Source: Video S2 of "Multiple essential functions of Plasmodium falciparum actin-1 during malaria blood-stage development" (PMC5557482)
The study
The authors use rapamycin-activated DiCre recombinase to cut out part of the parasite's actin-1 gene (pfact1) in cultured blood stages, and test what the protein does during growth inside erythrocytes, release from them (egress) and invasion of new ones.

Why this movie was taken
To compare how merozoites, the small released parasites, interact with erythrocytes with and without parasite actin-1. Mature schizonts were held before egress with the reversible inhibitor Compound 1, washed, and mixed with erythrocytes at 37 °C. Top two panels: DMSO controls. Bottom two: rapamycin-treated (RAP), pfact1 excised in about 98% of parasites. The two panels per row appear to be separate examples. Images look like transmitted light; no fluorescent marker is mentioned. Blue (top) and white (bottom) arrows were added by the authors to point at merozoite-erythrocyte encounters. One image per second; printed clock, relative time, 00:00 to 04:54 min. Scale bar 5 µm.

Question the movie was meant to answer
What happens to merozoites and to the erythrocytes they contact, and does this differ between control and RAP parasites?

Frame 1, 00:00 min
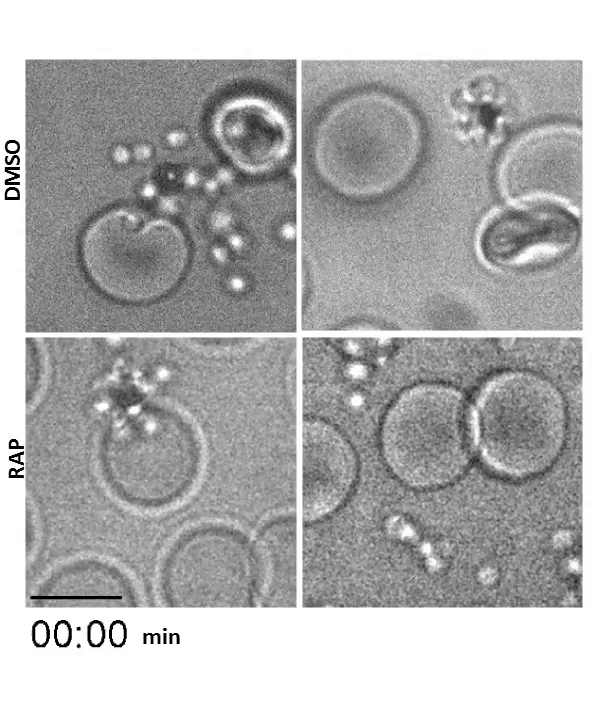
Malaria merozoites have just a few minutes after egress to find and enter a new erythrocyte. From other work, a merozoite first attaches and often dents the host membrane, then reorients so its apex faces the cell. Rhoptry and microneme secretion builds a tight junction, and the parasite's actin-myosin motor is thought to drive it inward while a vacuole forms around it. The mature erythrocyte has no motility of its own, although ligand binding can soften it through host signalling (PMC5333951), so dents report forces or signals that start with the parasite. Excising pfact1 asks which of these steps need parasite actin: attachment, deformation, or entry itself.

Egress is over in the first control: merozoites have scattered around a dark residual body, probably haemozoin left by the mother schizont. A neighbouring erythrocyte is already sharply indented where parasites lie against its rim, consistent with strong deformation or the start of entry. In the second control, the merozoites are still packed tightly around their pigment, so egress may only just be finishing. One RAP brood is likewise clumped around pigment, pressed against or overlying an erythrocyte that keeps a nearly round outline; the other lies in small groups, apart from smooth, round erythrocytes. The broods are at different stages of dispersal and contact, so this single frame cannot yet show an actin-1 effect.

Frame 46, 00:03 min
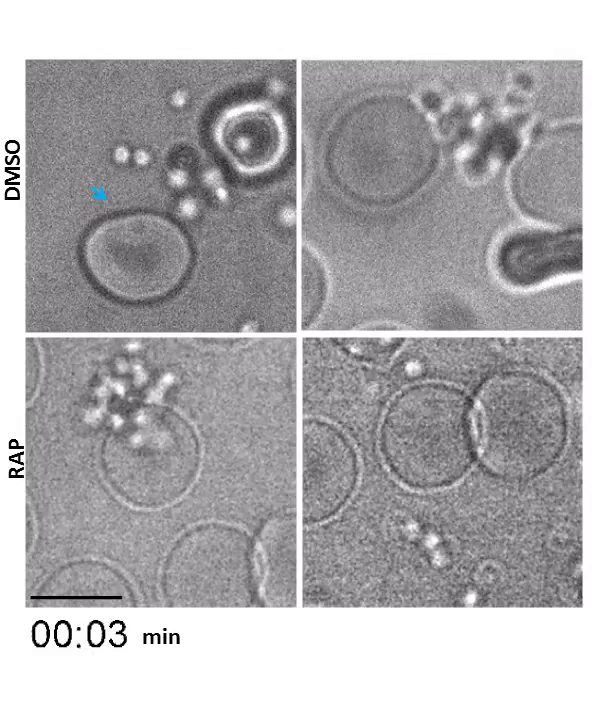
A control merozoite probably completes entry here. In the first control, a small ring-shaped body sits in the erythrocyte notch at 1 s with the rim curling round it; by 2 s it lies within the cell's outline in a pinched pocket, and by 3 s the rim has closed into a smooth, slightly flattened outline with only a faint mark beneath it. Penetration was therefore probably under way from the first frame. In other work internalisation takes about 10 s (PMC4344246), driven by the actin-myosin motor through the tight junction, and the membrane then seals behind the parasite. Detachment followed by elastic recoil is the alternative; a persistent internal parasite would settle it.

The second control brood spreads abruptly from its pigment, bringing merozoites to a neighbouring erythrocyte's rim. Its compact starting state and sudden burst suggest that egress was just finishing.

The first RAP brood loosens only slightly and remains against its erythrocyte; in both RAP examples the erythrocytes stay round. Three seconds without a dent does not yet establish an actin-1 defect.

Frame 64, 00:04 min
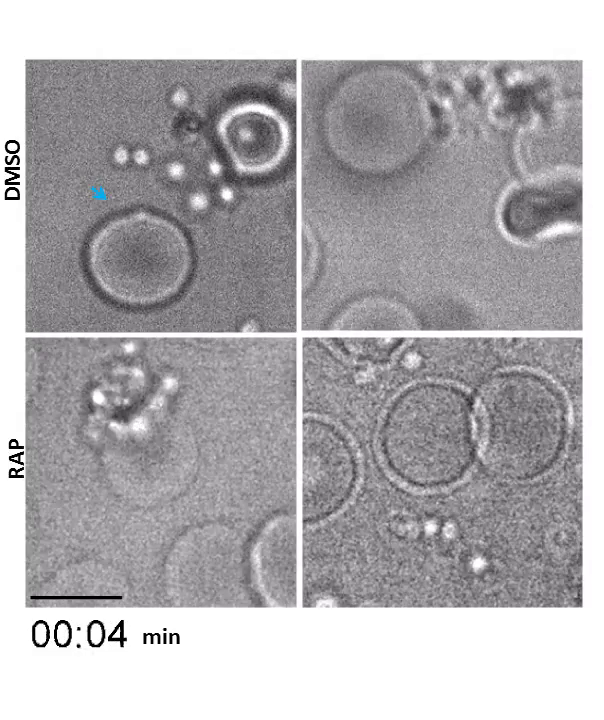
The first control erythrocyte is springing back after its encounter. Within one second its flattened outline becomes nearly circular, leaving a small cusp at the rim where the notch closed. The spectrin-based membrane skeleton probably drives this elastic recoil once the merozoite stops pulling or pushing. The cusp could mark a sealing entry site or a parasite just beneath the membrane, but no distinct internal parasite is visible, so entry remains probable rather than shown.

In the second control, merozoites now lie along the nearby erythrocyte's edge, which stays smooth. They may be making weak initial contacts, which in other work precede stronger deformation. The erythrocytes shifted along with the brood, so parasite motility cannot be inferred from that displacement.

The first RAP brood remains beside its erythrocyte, whose outline fades with a focus change rather than evident lysis. In the second, merozoites stay outside round host cells. Without a clearly resolved RAP contact, these round outlines do not test whether actin-1 is needed for deformation or entry.

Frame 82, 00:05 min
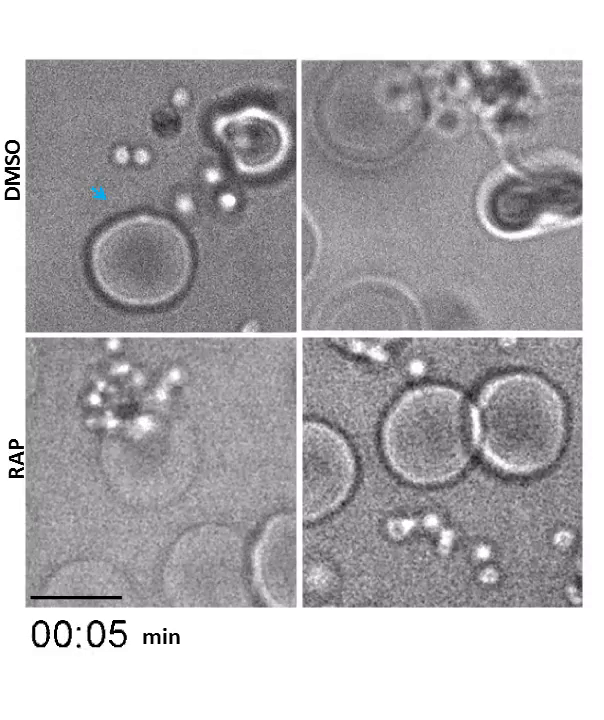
The first control erythrocyte has almost finished recoiling: its rim is smooth and only a faint bright point remains where the notch closed. With no internal parasite resolved, this point could be a sealing entry site or a parasite just under the membrane. Meanwhile a second erythrocyte beside the same brood, flattened on one side since about 2 s, buckles into a deep notch on the side facing the merozoites within one second. Parasite adhesion and pulling probably cause this, although the contacting merozoite is not clearly resolved and tilting of the cell could contribute.

In this control the dark residual body is now bare, its merozoites having let go of it. In the second control, merozoites lie at and over the neighbouring erythrocyte's edge, while a side-on erythrocyte keeps its shape; the thin line running from it toward the brood is the edge of a paler cell overlapping it, not a membrane tether.

The first RAP brood now loosens into distinct merozoites, but they stay gathered round their pigment. Loss of actin-1 therefore does not prevent loosening, though complete release may be slower than in the first control. RAP erythrocytes stay round, including the one the brood touches or overlies, but firm attachment is unproven.

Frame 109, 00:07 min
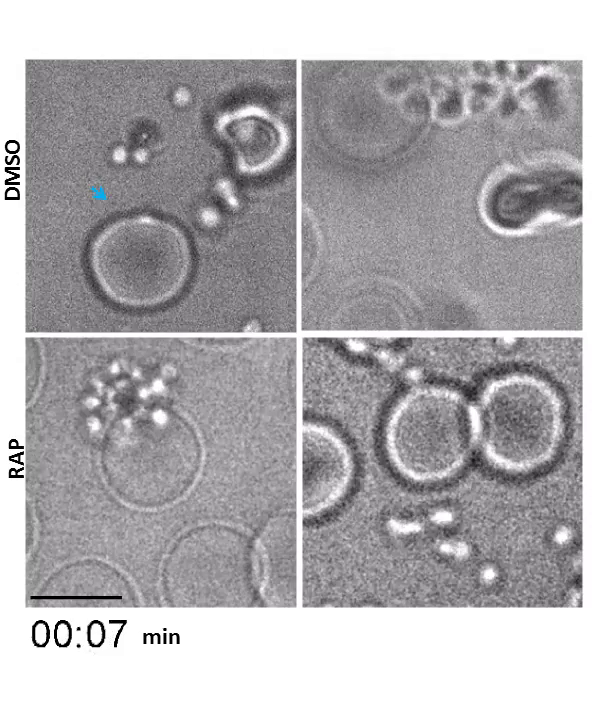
In the first control, the second erythrocyte holds its deep notch facing the merozoites for about two seconds, so a sustained force, probably from an adherent merozoite pulling or wrapping membrane around itself, is a better explanation than brief buckling. No entering parasite is resolved there, and a tilted cell remains possible. The first erythrocyte beside it stays round but keeps a small bright point on its rim at the closed notch, and this point grows brighter rather than fading as a purely elastic cusp should. A sealing entry site or a parasite just under the membrane would fit.

Second-control merozoites fan out across a neighbouring erythrocyte's edge, and at least one overlies its face, without denting it.

The first RAP brood spreads into a ring around its pigment and overlaps its erythrocyte, but the ring does not break up. In the second, one merozoite now lies at or very near a host rim. Both erythrocytes stay essentially round, so proximity is possible without actin-1, but attachment is not yet shown.

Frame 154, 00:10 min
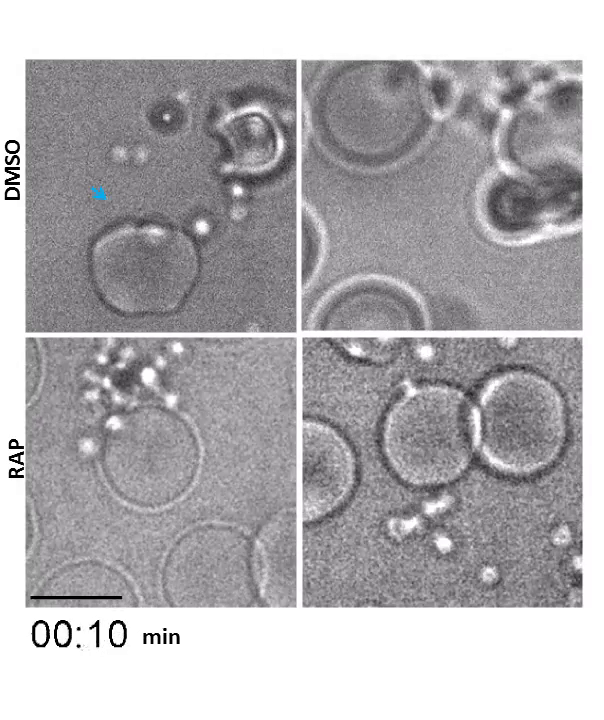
The first control erythrocyte begins a whole-cell response. By 9-10 s, about seven seconds after the notch closed, its outline turns from round to angular, while the bright spot at the old notch lengthens just beneath the rim. A newly internalised parasite straining the membrane would fit the spot, and early crenation (echinocytosis) would fit the angles, although focus has shifted. In other work echinocytosis starts about half a minute after internalisation (PMC4344246), so this would be a fast example. Another merozoite reaches the same cell's edge, while the neighbouring erythrocyte keeps its deep notch.

A RAP merozoite stays at one part of a host rim for about three seconds in the second RAP example, and by 10 s a tiny point projects there while the rest of the cell stays round. At least brief adhesion therefore seems possible without actin-1, as expected if surface ligands mediate it, although a near approach would look similar. The point may be the parasite itself or slightly pulled membrane. The first RAP brood leaves merozoites along its erythrocyte's rim without a clear dent.

Second-control merozoites spread between erythrocytes; one lies against a smooth rim without denting it, so contact alone does not guarantee deformation even with actin-1.

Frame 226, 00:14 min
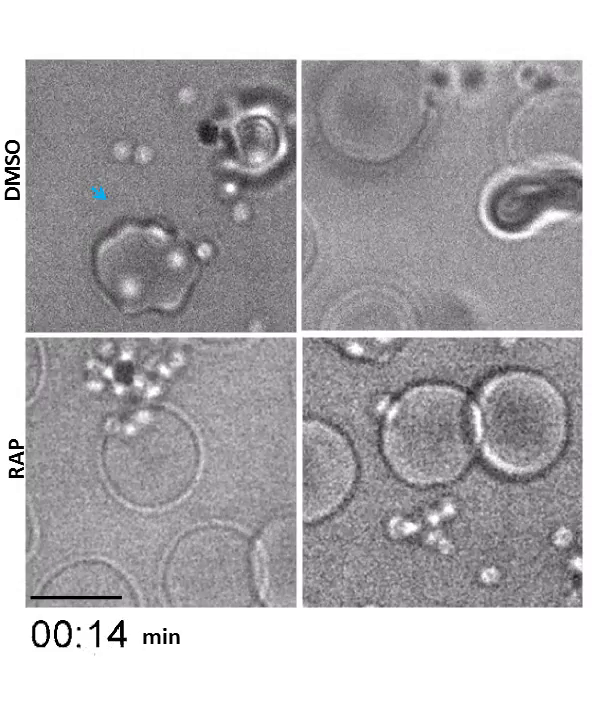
The first control erythrocyte develops into a full echinocyte. The angular outline of 10 s becomes scalloped around most of the circumference by 14 s, beyond the local dent. In other work this follows most invasions, probably through osmotic or membrane changes after rhoptry secretion, but merozoites whose actin is blocked by cytochalasin D also trigger it without entering (PMC4344246). It therefore reports successful signalling or secretion, not entry itself. Two bright spots appear within the outline as the scallops form, so they are probably spicules seen face-on, though merozoites lying over the cell are possible. Another merozoite remains outside at the rim. The bare residual body drifts against the neighbouring notched erythrocyte by 11-12 s and stays there.

In the second RAP example, a merozoite travels from the rim over the erythrocyte's face and back to the edge within about four seconds, ending outside. This suggests loose, mobile contact; rolling or drift could explain it without actin-driven motility. Its host, like the first RAP erythrocyte with merozoites overlying its edge, stays round.

A second-control merozoite lingers beside a rim without clear denting, though focus fades.

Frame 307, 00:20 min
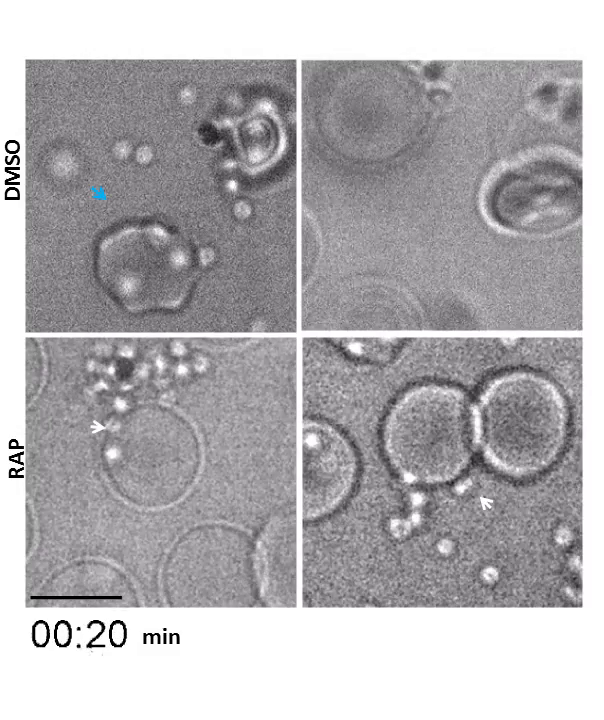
RAP merozoites are making repeated contact with erythrocytes without committing to any of them. In the second RAP example, the merozoite at the rim comes free within a second, and what is probably the same parasite reaches the neighbouring erythrocyte and then overlies its edge, so its first contact was reversible. Other members of that brood, still joined in a short chain, now touch the first host's lower rim. In the first RAP example, a merozoite wanders over its host's face and back toward the rim in about four seconds, while another sits at the edge. The hosts stay round throughout. Weak, low-affinity adhesion plus drift could explain this; gliding is not required.

The first control erythrocyte is still crenated at 17 s, its scallops settling into a more angular outline, with two bright spots in place and a merozoite outside at the rim. That panel's recording then stops and its last image is held, so whether the crenation lasts cannot be judged. In the second control, a merozoite stays with the erythrocyte rim from about 9 s and shifts along it, an early contact without a dent. The side-on erythrocyte there broadens, probably by tilting.

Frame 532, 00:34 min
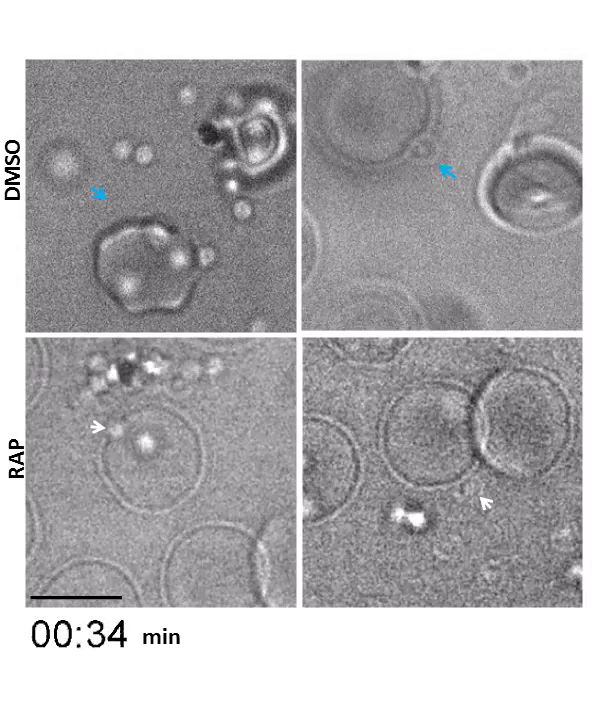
RAP merozoites can stay with a host for many seconds, yet none goes on to dent or enter it. In the second RAP example, the arrowed merozoite keeps its place at the junction-side lower rim for about 14 s. Nearby, a chain of siblings touching the first host folds up and comes away by about 30 s, still stuck to one another. In the first RAP example, one parasite stays at the arrowed rim from at least 27 s while another wanders across the face. This strengthens the case for actin-1-independent attachment, probably through surface ligands and secreted adhesins, but a narrow gap or weak tether remains possible. The hosts stay round.

In the second control, a merozoite shifts down the erythrocyte edge, then settles by 25 s and holds there. By 33-34 s the rim beside it looks slightly flattened or concave, perhaps the first sign of local deformation, though poor focus prevents calling this a dent or entry.

The first control still shows only its held image from 17 s, so it adds nothing here.

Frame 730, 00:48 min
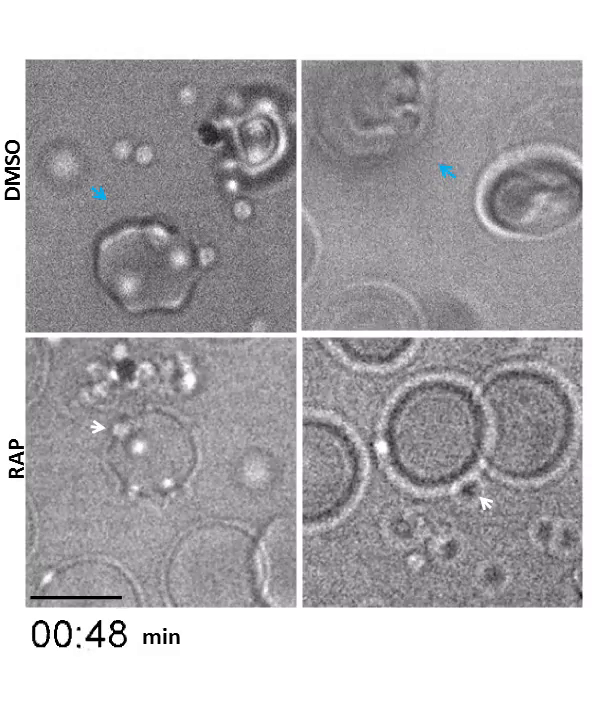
A second control merozoite probably enters here. The parasite that had settled at the rim sits in a shallow dent by about 40 s; from 43 s the edge pinches sharply round it, and by 47-48 s a long fold crosses the cell while a ring-shaped body lies within the outline beneath the rim and no parasite is left outside at that site. Motor-driven pulling and membrane wrapping probably drive this, and in other work strong deformation precedes successful invasion (PMC4344246). Poor focus means a fold or a parasite lying over the cell cannot be excluded.

Loss of actin-1 does not seem to stop merozoites from triggering a host response. The first RAP erythrocyte turns angular at 36-37 s, then becomes smaller and scalloped. One merozoite has been at the arrowed rim since at least 27 s, and another crosses the face and leaves the far rim at 36-37 s, so either could be the trigger. Bright interior spots appear with the points at 40-42 s and are probably spicules seen face-on. This is probably echinocytosis: cytochalasin-treated merozoites that cannot enter still crenate erythrocytes (PMC4344246), probably by secreting rhoptry material.

In the second RAP example, the arrowed merozoite keeps its place and another reaches the first host's opposite rim, yet both erythrocytes stay round.

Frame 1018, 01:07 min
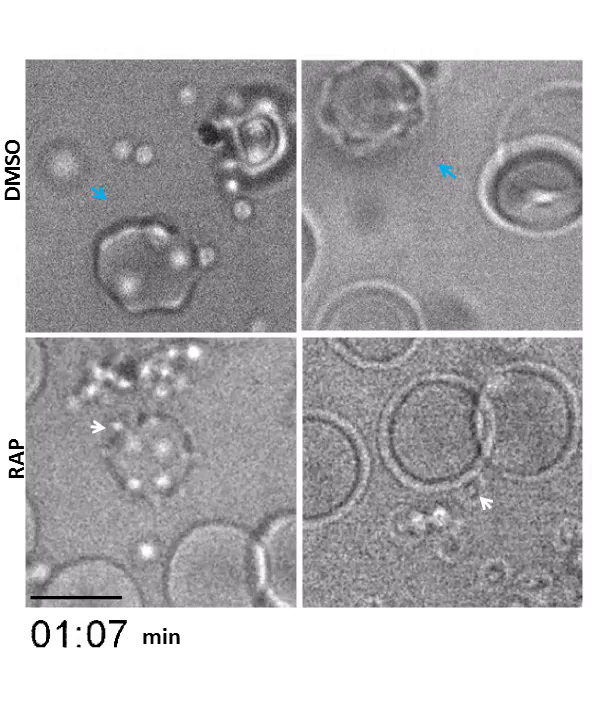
The second control erythrocyte moves from local pinching into whole-cell crenation. The deep fold seen at 48 s gives way to scallops that appear from about 52 s and ring most of the rim by 57 s, within ten seconds of probable entry, although sharper focus makes them clearer. Probably ion and water loss or a membrane change set off by parasite secretions has taken over from local force. A small rounded body stays at the former contact site just inside the outline, consistent with an internalised parasite, though a crenated lobe could look alike. The panel's last new image comes at about 61 s, so the persistence of crenation is unknown.

The first RAP erythrocyte stays crenated and is nearly a fifth narrower than before, with a merozoite still at its arrowed rim. The bright spots within its outline increase to about four, probably spicules seen face-on, though overlying merozoites are possible. This supports host crenation without actin-1 and without visible entry.

In the second RAP example, the arrowed merozoite appears to keep its place, though it becomes faint, while the contact on the opposite rim is lost by 51 s. Another parasite sits at a neighbour's rim around 60-63 s and is gone by 67 s. These hosts remain round, so contact alone does not guarantee crenation.

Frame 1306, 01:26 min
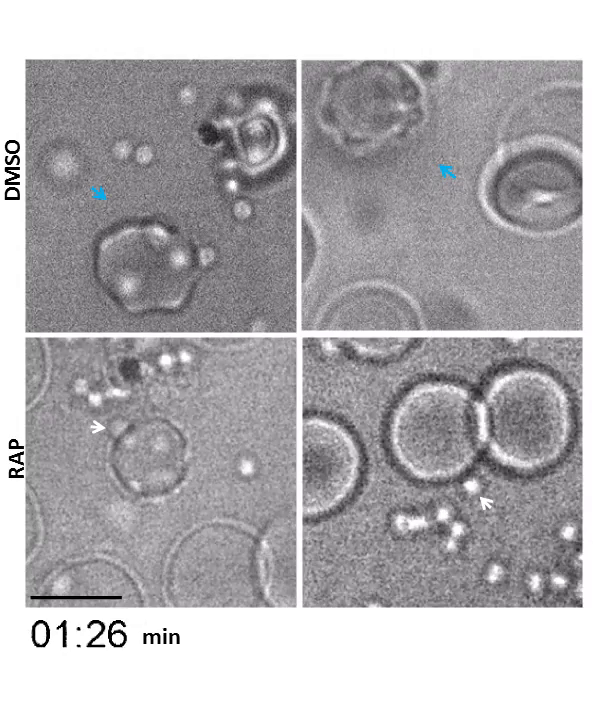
The first RAP erythrocyte stays contracted, with a merozoite still outside at its arrowed rim. It is about a fifth narrower than before it crenated, and smaller than its round neighbours. Between 67 and 86 s its points look finer and its outline rounder, but focus shifts at the same time and the interior spots keep their arrangement, so a real change toward a sphero-echinocyte cannot be claimed. Ion and water loss or an altered membrane bilayer would hold it in this state. The spots fit spicules better than internal parasites, and no entry is visible.

Its brood, meanwhile, is still gathered about the pigment more than a minute after loosening, whereas the first control's residual body was bare within about five seconds. In other work actin filaments surround the food vacuole at the basal end of the forming daughters (PMC6688858), so without actin-1 these merozoites may be incompletely separated.

In the second RAP example, the arrowed merozoite keeps its place beneath the junction and, in sharper focus at 86 s, is clearly outside. A long-lasting attachment is therefore likelier, but its host remains smooth. Another merozoite touches a neighbour's rim at 70 s and is off that spot by 73 s, showing how variable contact stability is. Neither control panel is still recording.

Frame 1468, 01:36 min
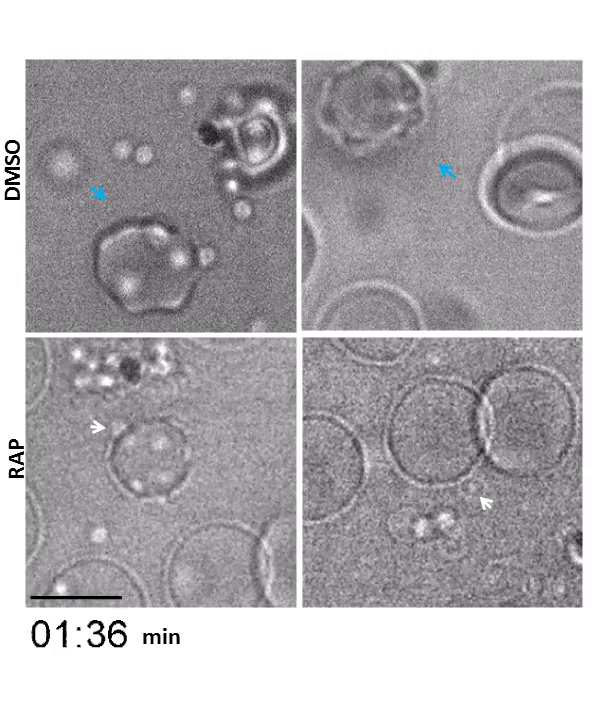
RAP merozoites keep sampling erythrocytes without committing. In the second RAP example, a passing merozoite leaves the upper neighbour's rim, reaches the first host's upper edge by 91 s, overlies its face at 93 s and is clear of it again by 95 s. Such a brief visit fits weak, reversible adhesion plus drift, without requiring actin-driven gliding. The arrowed sibling holds its place beneath the junction through 95 s, then fades as focus shifts, so its detachment cannot be inferred. Both hosts stay round, so neither brief nor prolonged contact has visibly triggered a response here.

The first RAP erythrocyte remains small, with a merozoite outside its arrowed rim. Its interior bright spots and lower-rim points are distinct at 96 s, which fits sustained echinocytosis without visible entry. The control panels give no comparison at this time.

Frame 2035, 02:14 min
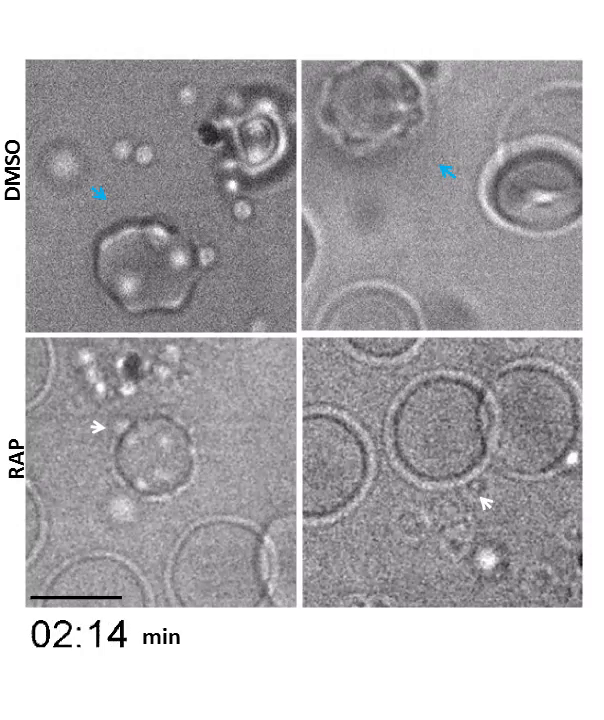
Without actin-1, a merozoite can apparently stay with an erythrocyte for well over a minute without progressing. In the second RAP example, the arrowed parasite reappears beneath the junction in most views and is still outside the rim at 02:14, so its fading at 96 s was probably focus rather than detachment. Its host shows no sustained dent or crenation. Adhesion is probably holding it while motor-driven entry is missing, although an inert or wrongly oriented parasite would look similar.

Other contacts remain brief: one merozoite reaches this host's lower rim at 01:49 and has left that spot by 01:55, while another lies at the right-hand neighbour's outer edge by 02:14.

The first RAP erythrocyte stays small, with a merozoite outside its arrowed rim. Its four bright spots keep roughly the same arrangement, fitting persistent spicules or adherent parasites better than drifting ones. It shows no recovery from probable echinocytosis and no visible entry. Both control panels remain frozen, so they offer no comparison at this stage.

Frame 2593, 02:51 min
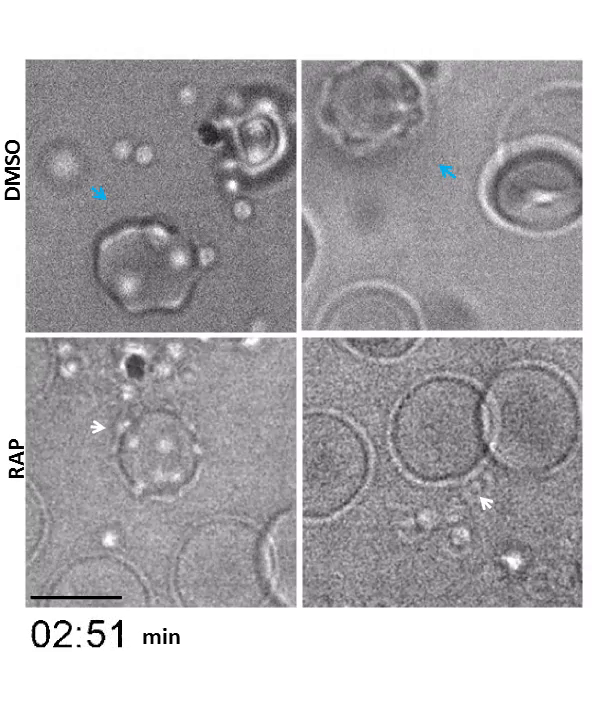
The crenated RAP erythrocyte shows no recovery about two minutes after it first turned angular, while merozoites without actin-1 still make contacts that lead nowhere. In the first RAP example, this cell stays small with blunt points along its lower rim, and the arrowed merozoite remains outside. Its interior spots brighten and dim with focus in much the same arrangement, so they are probably spicules or adherent parasites, with no entry visible.

Around this host, one merozoite touches the lower rim at 02:26 and has left by 02:32; another sits at the opposite rim from 02:26 to 02:32 and is gone by 02:38. A free parasite, perhaps the first visitor, overlies the round neighbour's edge at 02:38–02:44, then moves off without denting or crenating it. Weak adhesion plus drift would suffice. A lasting host response probably needs effective apical secretion, not just contact.

The second RAP panel's recording ends at 02:23, with its arrowed merozoite at the same site for about two minutes and its host still round; the attachment cannot be timed beyond then.

